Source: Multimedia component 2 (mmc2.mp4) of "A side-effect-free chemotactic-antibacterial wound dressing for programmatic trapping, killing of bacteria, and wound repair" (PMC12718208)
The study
The authors make a gelatin-based hydrogel (GelMA) dressing containing silver nanoparticles wrapped in carboxymethyl chitosan (CMCS-Ag) and the peptide RGD, and test how Escherichia coli behaves in its presence.

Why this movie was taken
To watch bacteria near a hydrogel edge by laser confocal microscopy. Gel was cast in a confocal dish, half was cut away with a blade, the rest was hydrated and excess water removed, then E. coli suspension (OD600 0.6) was added and filming began immediately. Blue marks fluorescent E. coli; the text assigns blue to the control, GelMA alone, and red to GelMA/CMCS-Ag/RGD. This blue file is therefore probably the control, but its caption does not say so. The methods mention GFP-expressing bacteria, so the blue may be a display colour. Single panel; scale bar 100 µm. No clock is visible; frame interval and duration are not given. No label says which side is gel.

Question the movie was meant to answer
How are the bacteria distributed relative to the hydrogel edge, and does this change over time?

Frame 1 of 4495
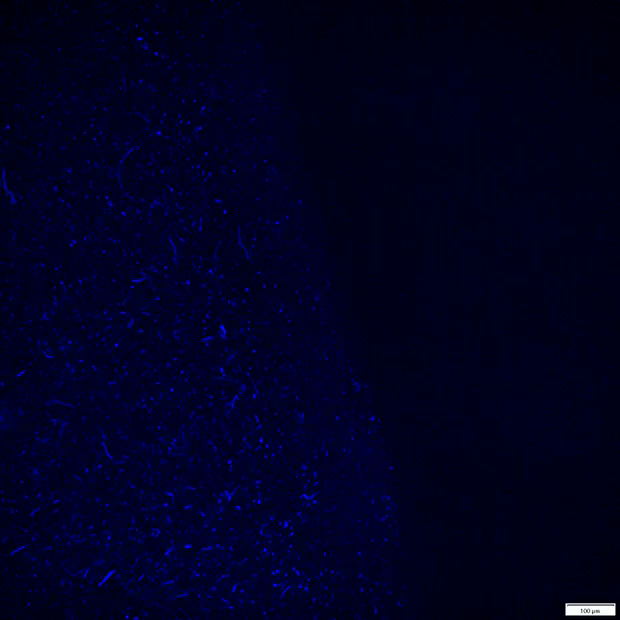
The system is a population of fluorescent E. coli meeting the cut face of a gelatin-based hydrogel. E. coli is a rod about 2 µm long that swims by rotating flagella, alternating runs with tumbles, and its receptors bias those runs toward attractants or away from repellents. Crosslinked GelMA generally has pores far smaller than a bacterium, so cells should explore the liquid and collect at the gel surface rather than enter it. The experiment asks whether they gather at, ignore or avoid that edge; in this probable GelMA-only control, no silver or RGD should influence them.

At the start, the bacteria occupy one side of a sharp oblique boundary and are almost absent from the other. The populated side is probably the suspension and the empty side the gel, which would then be excluding cells, although neither is labelled. Cells are scattered up to the boundary without a dense band along it, so no accumulation is evident yet. Most signals are points, single cells or small clumps barely resolved at this scale. Curved threads tens of micrometres long are too long for ordinary single rods; they may be swimming tracks blurred during exposure, filamentous cells or chains. One frame cannot establish motility.

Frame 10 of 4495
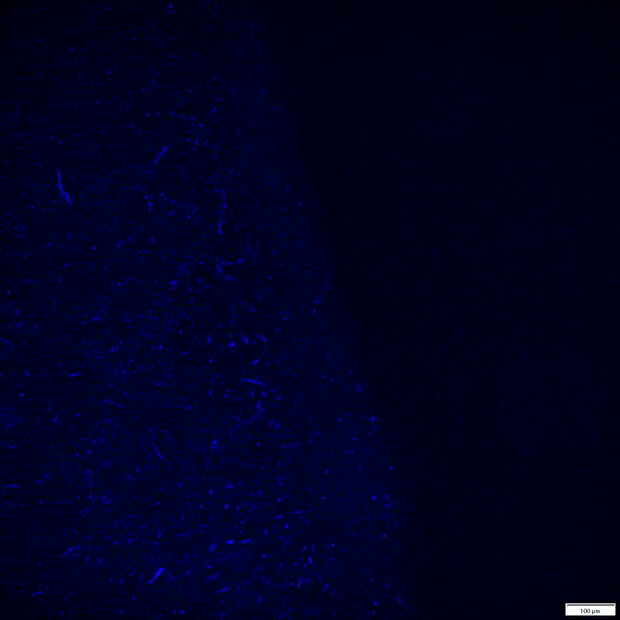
The suspension is flowing, carrying the bacteria toward the presumed gel edge. Away from that edge, several recognisable threads have moved about 100 µm in nearly the same direction while keeping their shape and orientation. Independently swimming cells would scatter in different directions, so this shared motion points to passive transport, probably currents left by adding the suspension, or evaporation-driven flow. It is not evidence of chemotaxis, though swimming could be hidden beneath the drift.

Closer to the boundary, matched cells travel less, and several bright cells beside it keep their positions. This fits liquid slowed by friction at a solid face. The interval is too short to tell whether those cells are attached to the gel or glass, or only sit in liquid that hardly moves. The boundary holds its place, the far side stays almost empty, and no dense band has formed, so the inflow has not yet produced visible accumulation.

The first note's swimming-blur explanation does not fit these persistent threads; they are more likely filamentous cells, chains or strand-like aggregates.

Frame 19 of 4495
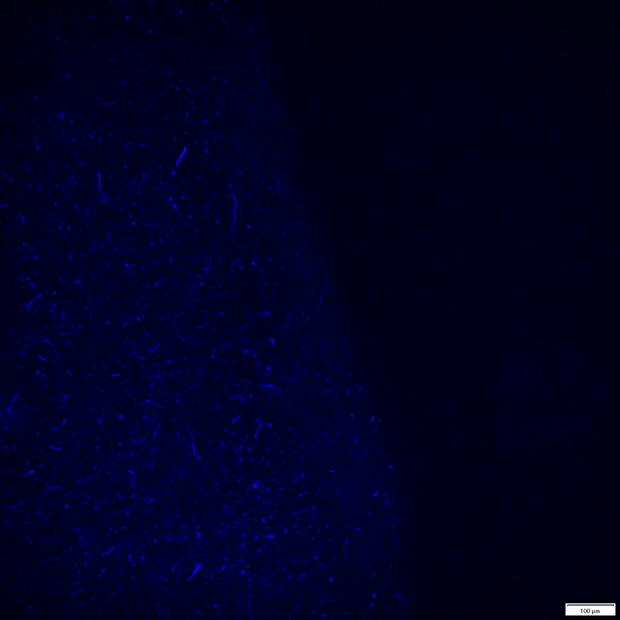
The suspension is still carrying the bacteria toward the presumed gel, and the current weakens as it nears the edge. Matched threads several hundred micrometres away move about 75 µm, one closer moves about 40 µm, and the nearest about 25 µm, all in nearly the same direction. A graded shared drift is what fluid flow produces; swimming cells would not keep such order. Bright cells on the boundary stay put, either attached or in almost still liquid.

The earlier note credited friction, but since this motion points into the face, blocking by the gel is probably more important: liquid that cannot cross must turn along, over or under it. That could explain why cells keep arriving without forming a dense band, while the far side stays almost empty.

The inflow is steady rather than stop-start: more than 500 µm from the face the whole population advances about 90 µm in each eight frames. Without a clock this cannot be turned into a true speed, and chemotaxis remains untested.

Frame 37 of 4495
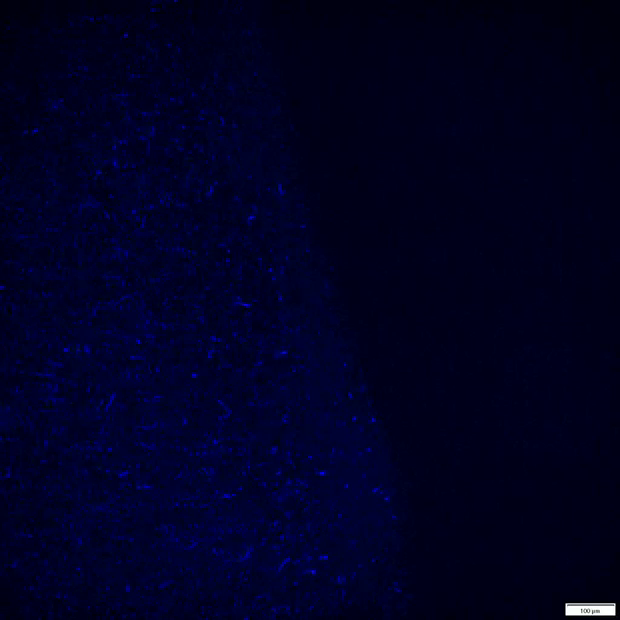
The current still carries the suspension toward the presumed gel and dies out near its face. A thread far from the edge advances nearly 200 µm in two similar steps, keeping its tilt, while a short rod-like signal beside the boundary scarcely moves. The population far from the face keeps advancing about 90–105 µm per eight frames, so delivery does not pause. This supports passive transport into a blocking face.

Signals on the boundary are not all fixed. Most creep along it by several micrometres during the interval, those on the upper face heading toward the lower part and many near the bottom heading the opposite way. They are probably cells or clumps carried in the thin layer of liquid that slides along the gel, although a few may be attached. Despite the inflow there is no dense band of cells, and the far side stays almost empty.

Many threads have been replaced by fainter, smeared signals, probably because cells leave the thin optical section as others enter, with motion blur; this is not evidence of cell death. Chemotaxis remains untested.

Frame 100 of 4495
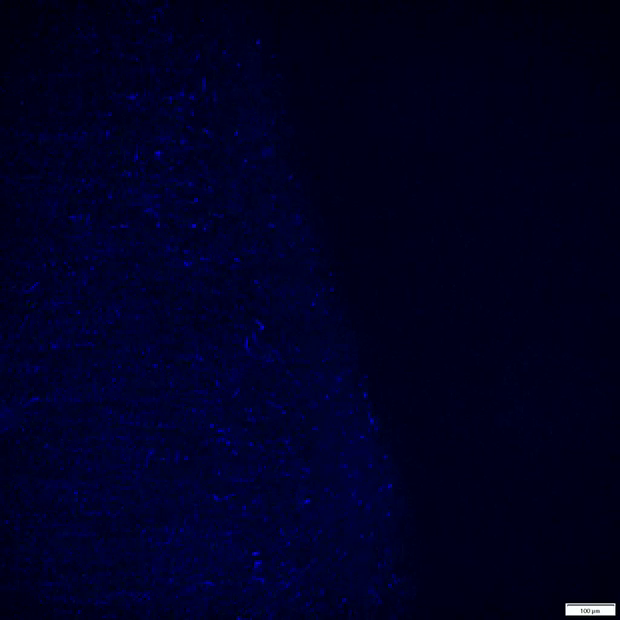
The current still brings bacteria in and replaces the ones in view, but the suspension has not built up a dense layer against the presumed gel. Far from the face the population advances about 90 µm per eight frames, within 150–300 µm only about 40 µm. Late in the interval, a small group of threads about 200 µm from the face shifts together toward it by some 20–30 µm, roughly keeping its arrangement. That is again passive carriage; cells swimming independently would probably have drifted apart.

Signals lying against the boundary slide slowly along it rather than staying attached. Those on the upper and middle face move downward at roughly 15–30 µm per 100 frames, those near the bottom move up at a similar or faster rate, and the two streams head for a point on the lower face where a bright signal barely moves. Liquid reaching a solid face at an angle must run along it, and opposing streams leave a stagnation point where they meet. With no growing band of cells and an almost empty far side, arriving liquid probably leaves the optical section by turning over or under the gel. The frames do not show that exit, and chemotaxis remains untested.

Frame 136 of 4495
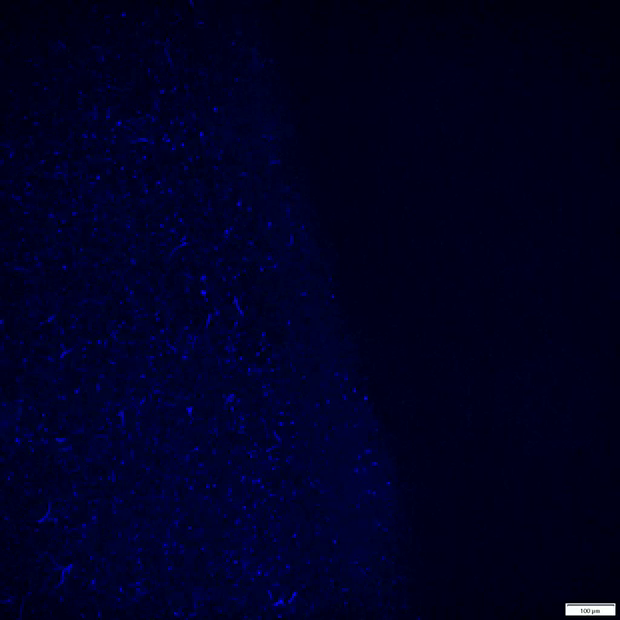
The current is still carrying *E. coli* passively toward the presumed gel and losing speed as it approaches. One thread can be followed for roughly 300 µm; its advance shrinks from about 100 µm in the first step to less than that over a longer step near the end. Meanwhile a V-shaped clump farther from the face advances about 160 µm, outpacing the thread over a shared step. Both keep nearly the same heading, and the clump keeps its orientation, as expected for cargo in liquid slowing before a blocking face. Swimming could still be hidden beneath this drift.

A bright signal on the lower boundary barely moves while cells stream in behind it, yet its neighbours are creeping along the face at about 20–30 µm per 100 frames, downward from above it and upward from below. It therefore probably rests where these slow streams meet, and attachment to gel or glass is not needed to explain it. No dense band forms and the far side stays almost empty. The apparent late rise in cells is not evidence of growth: many sharp signals appear at once, probably from refreshed video compression or reduced blur, perhaps with some new arrivals.

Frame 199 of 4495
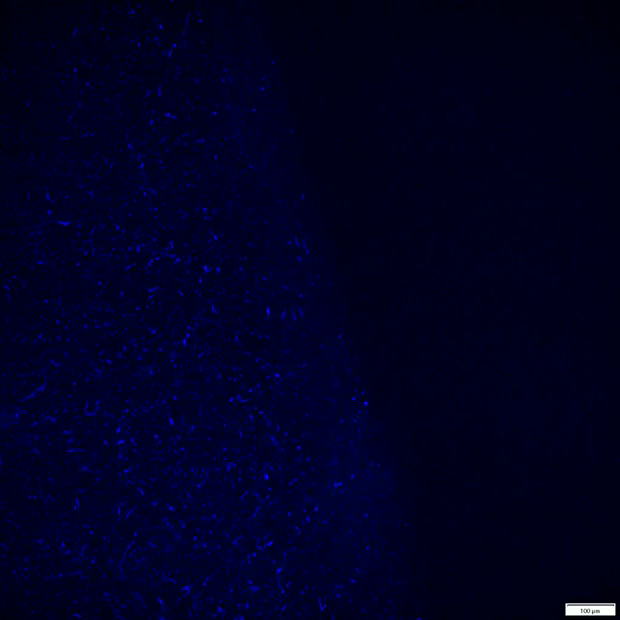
The current is still delivering *E. coli* toward the presumed gel as passive cargo. Two neighbouring threads far from the face advance nearly 400 µm together, staying about 100 µm apart and keeping their tilt. Independent swimmers would not hold such a formation. Their last two steps, about 70 µm each, are slightly shorter than the first at about 85 µm, consistent with liquid slowing before a barrier. The longer middle step of about 170 µm is not a surge, because the population far from the face moves steadily, about 85–100 µm in each eight frames. A third thread farther up the edge follows a parallel course, so the flow is broad and ordered.

Two bright signals at the boundary shift about 10 µm together. That shared creep argues against attachment and matches the slow run of liquid along the face: most signals above them move down it at roughly 15–25 µm per 100 frames, while many below move up. No dense band forms, and the far side remains almost empty. The many sharp points at the end resemble the earlier jump in clarity and do not establish growth or recruitment; chemotaxis remains untested.

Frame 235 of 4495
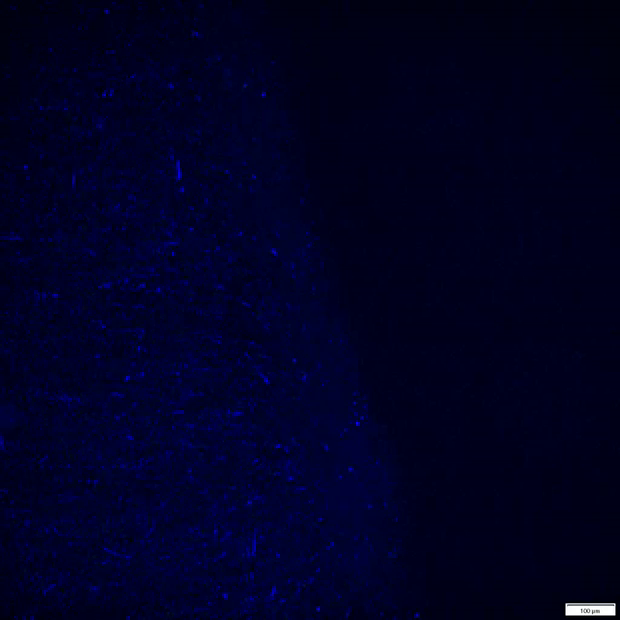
The current is still carrying *E. coli* passively toward the presumed gel, and its slowing can now be compared between objects over the same interval. Late on, a thread about 500 µm from the face advances roughly 80 µm, one about 330 µm away advances 50 µm, and one about 260 µm away only 30 µm. All keep their near-upright orientation. Speed set by distance from the face, rather than varying cell by cell, is what liquid slowing before a barrier produces. Earlier, a tilted thread and a U-shaped one moved about 80 µm side by side.

At the lower edge, slow streams creeping along the face from both sides bring signals together at about 20–30 µm per 100 frames. Two bright signals there seem to hold their places for about half the interval, and a small cluster then shows a different arrangement. Both fit cells or clumps shuffled by this converging creep rather than bound to the gel. The cluster remains a local patch: no dense band forms, and the far side stays almost empty. The gradual dimming accompanies coarser image detail, so it does not show that bacteria were depleted or killed.

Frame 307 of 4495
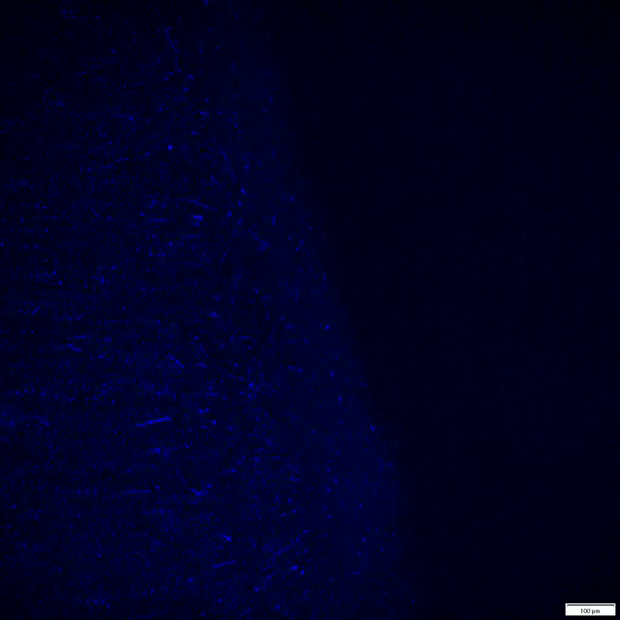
The current is still carrying *E. coli* toward the presumed gel, and threads now move with it whatever way they point. One about 70 µm long, lying almost along the flow, advances roughly 230 µm with its tilt unchanged; its last step is about 75 µm. Earlier in the interval, a steeply tilted thread and a short rod-like signal beside it each moved about 80 µm. A filamentous swimmer should be driven mainly along its own axis, so similar speeds at different angles favour passive cargo. Over that last step, a clump nearer the face moves only about 60 µm, again fitting liquid slowing before a barrier.

The small cluster seen at the edge at the start is no longer recognisable, and a single bright signal sits nearby at the end. Signals along the face are still creeping, slowly downward above this place and upward below it, and some hardly move where they meet. The cluster was therefore probably rearranged, merged or carried out of focus by the creeping liquid rather than released from the gel. No dense band forms and the far side stays almost empty. The brief mid-interval abundance of sharp points, recurring and fading as before, is probably compression refresh rather than recruitment.

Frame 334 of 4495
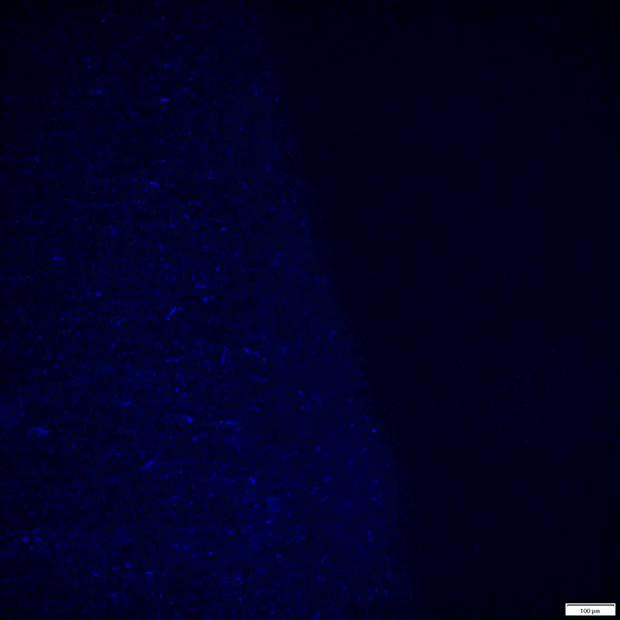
The current still delivers *E. coli* passively toward the presumed gel, and the zone where it slows looks stable. Over the same final step, a clump nearly 700 µm from the face and a tilted thread about 500 µm away each advance roughly 70 µm, a short object nearer about 60 µm, and one about 300 µm away only about 40 µm. That last object covered about 60 µm in the step before, so it slowed as it approached. Similar travel farther out, then a decline within a few hundred micrometres, fits the gradient seen earlier. The liquid is probably turning over or under the gel, within a distance set partly by its depth.

One bright signal at the boundary holds its place throughout. This does not show anchoring, because neighbouring signals creep along the face by only a few micrometres in so short an interval, faster near the bottom than above, and liquid where the two streams meet is almost still. No dense band forms, the far side stays almost empty, and chemotaxis remains untested.

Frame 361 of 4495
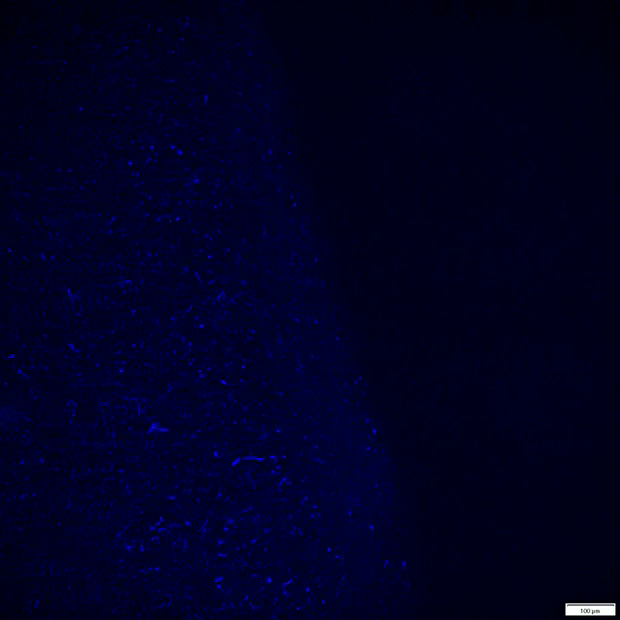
The current continues to carry *E. coli* passively toward the presumed gel, and the suspension is squeezed along its path as it slows. The tilted thread seen earlier about 500 µm from the face advances roughly 75, 55 and then 45 µm in successive steps, ending near 300 µm. The clump behind it covers about 95, 70 and 70 µm, so the gap between them along the flow shrinks from about 215 to 160 µm. Their separation across the flow hardly changes.

Liquid is nearly incompressible, so this narrowing without sideways spread suggests that it leaves vertically, over or under the gel. Creep along the face points the same way: signals above and below a point on the lower face move toward each other at roughly 20–25 µm per 100 frames, so liquid is not escaping sideways there either. The bright signal that keeps its place lies near that meeting point and need not be attached.

No dense band of resolved cells forms and the far side stays almost empty. The diffuse light just in front of the face is, however, about a quarter stronger than at the first frame, an early sign that bacteria may be collecting above or below focus. Chemotaxis remains untested.

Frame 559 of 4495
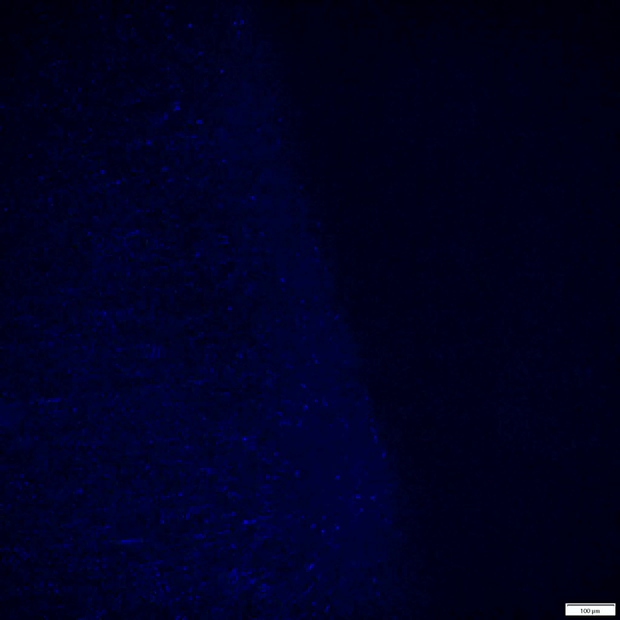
The suspension beside the presumed gel is being replaced, and arriving *E. coli* still do not build a dense layer of resolved cells on its face. The conspicuous clump and threads present at the start are gone within the first step and others take their place. The drift behind this turnover is unchanged in kind: the population advances about 80 µm per eight frames more than 500 µm from the face, about 50 µm at 300–500 µm and about 25 µm nearer.

A smooth glow now stands out along the face, roughly 200 µm wide and slightly brighter than at the start of the interval. Over the same stretch, fewer cells are resolved beside the upper face. Out-of-focus cells collecting where liquid stalls and turns vertically would explain both, although lost image detail also hides faint cells.

Signals against the face creep toward the lower part from above, at about 10–30 µm per 100 frames, while those below approach more irregularly. The boundary signal that recurs within about 15 µm sits near their meeting point, so it need not be attached. The far side stays almost empty, and chemotaxis remains untested.

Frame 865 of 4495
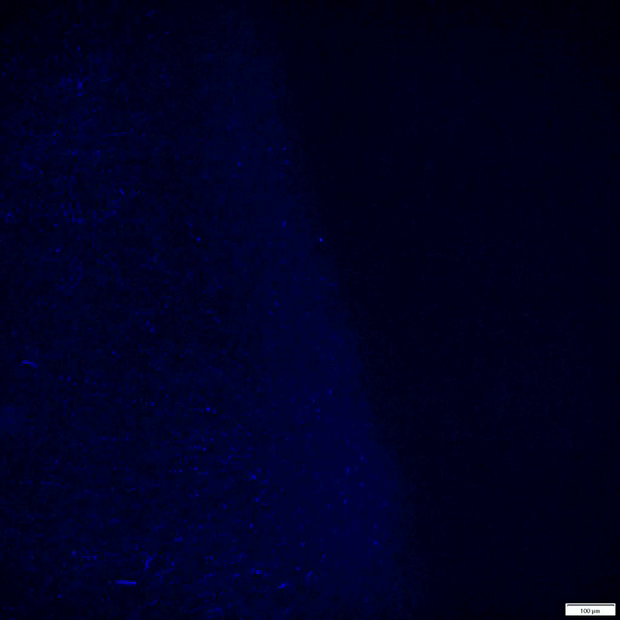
The suspension is still being renewed beside the presumed gel, while diffuse light on its face slowly strengthens. New threads, some near-upright and others lying along the earlier flow, keep appearing. The population carrying them still moves toward the face, about 75 µm per eight frames far from it, 45 µm at 300–500 µm and 25 µm nearer, so delivery continues.

The soft glow lining the face, roughly 200 µm wide, gains about a tenth in brightness beside the lower face and less beside the upper. Meanwhile the cells resolved within about 300 µm of the face fall by roughly a third. Arrival and loss are therefore not obviously balanced: cells probably leave focus here and add to the glow as liquid slows and turns, although scatter at the gel and coarser image detail could contribute. No dense layer of resolved cells forms.

One bright signal on the middle face can be followed along the edge for about 30–40 µm, down toward the lower face, where signals from below arrive in the opposite direction. It is carried by creeping liquid rather than attached. The far side stays almost empty, and chemotaxis remains untested.

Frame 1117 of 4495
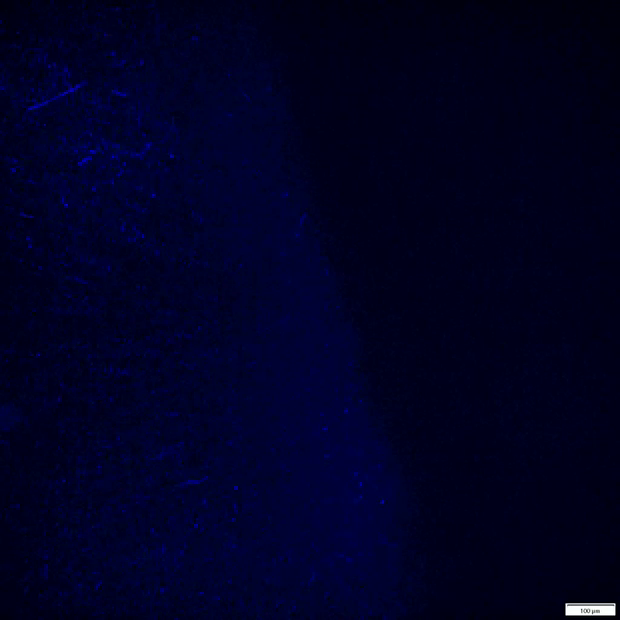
The inflow beside the presumed gel changes course during this interval. Opposite the upper face, bacteria that had moved straight in now slant along the face toward its lower part; late in the interval they shift about 60 µm inward and 25 µm along it in each eight frames. Farther down, the stream keeps moving in at about 75 µm, tilting slightly the other way, so the two converge. The shift is probably a change in the driving current, perhaps evaporation or uneven wetting; the frames do not show its cause.

This stream brings a real patch of cells. More points and threads are resolved 300–650 µm from the upper face, including a nearly straight thread about 120 µm long, while fewer are resolved near the lower face, so a sharper image alone cannot explain it. The thread is far longer than an ordinary *E. coli* rod and is probably a filamentous cell, a chain or a strand-like aggregate.

The bright signal on the middle face creeps about 60 µm down it, faster than before, so it has moved on rather than detached. The glow persists, a little broader beside the lower face, no dense layer of resolved cells forms and the far side stays almost empty. Chemotaxis remains untested.

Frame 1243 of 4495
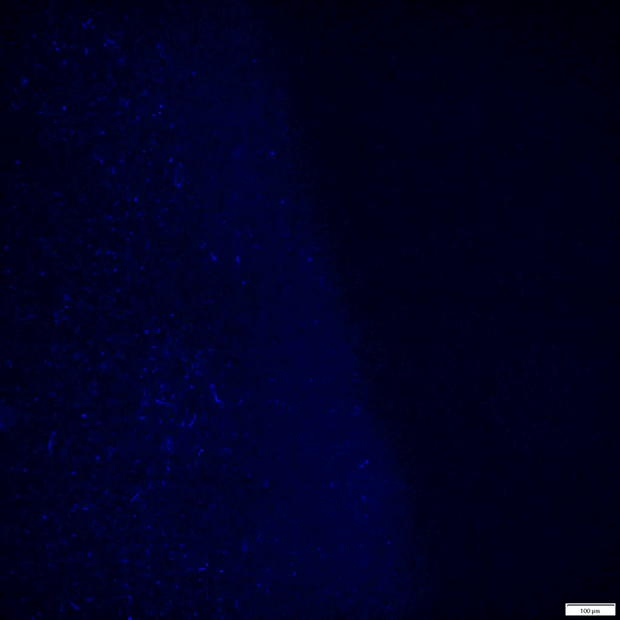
The current is still carrying *E. coli* toward the presumed gel as passive cargo, and opposite the upper face it now runs partly along it. The long straight thread probably travels about 400 µm with a curved neighbour. Its steps fall from roughly 115–140 µm to about 75 µm as its path bends some 20° toward the line of the edge, and the whole upper population moves at a similar slant. The thread also steepens and appears shorter, as expected if decelerating liquid rotates and folds or tips a flexible filament or aggregate. Farther down the edge, two threads seem to head almost straight in, the rear one closing on the front, again fitting slowing flow.

This sideways turn does not carry liquid away from the gel. Signals creep down the middle face at about 40 µm per 100 frames, while others creep up from the bottom at a similar rate. Streams that meet at a wall leave room only above or below, so vertical exit becomes more likely, not less.

The bright signal at the lower face shifts only about 20–30 µm because it nears that meeting point. The glow beside the upper face brightens by about a tenth, no dense band of resolved cells forms, the far side stays almost empty, and chemotaxis remains untested.

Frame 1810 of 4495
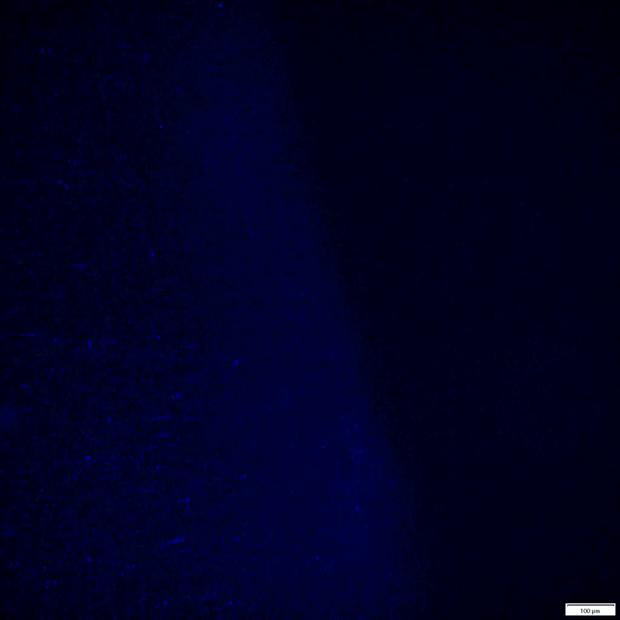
Inflow toward the presumed gel continues, and the glow beside the face broadens while resolved cells there become scarce. Far from the lower face the population advances about 70 µm per eight frames, slightly less than before; early on, the slant along the upper face ends and bacteria move straight in again. Different threads appear in each sample, including an upright one early and a bright folded one later.

Beside the lower face, the glow widens from about 230 to 310 µm. Within 150 µm of the upper face, resolved cells fall to about half or less, while several hundred micrometres away many remain. If the glow is light from bacteria, they are gathering above or below focus in the slow zone, although blur and compression can also hide faint cells inside it. The gel edge still carries no dense layer of resolved *E. coli*.

Signals along the face keep creeping toward the lower part from both sides. Late on, one drifts about 55 µm up the lower face in roughly 190 frames, so bright signals there are carried slowly rather than loosely attached. The far side stays almost empty, so exclusion holds; chemotaxis remains untested.

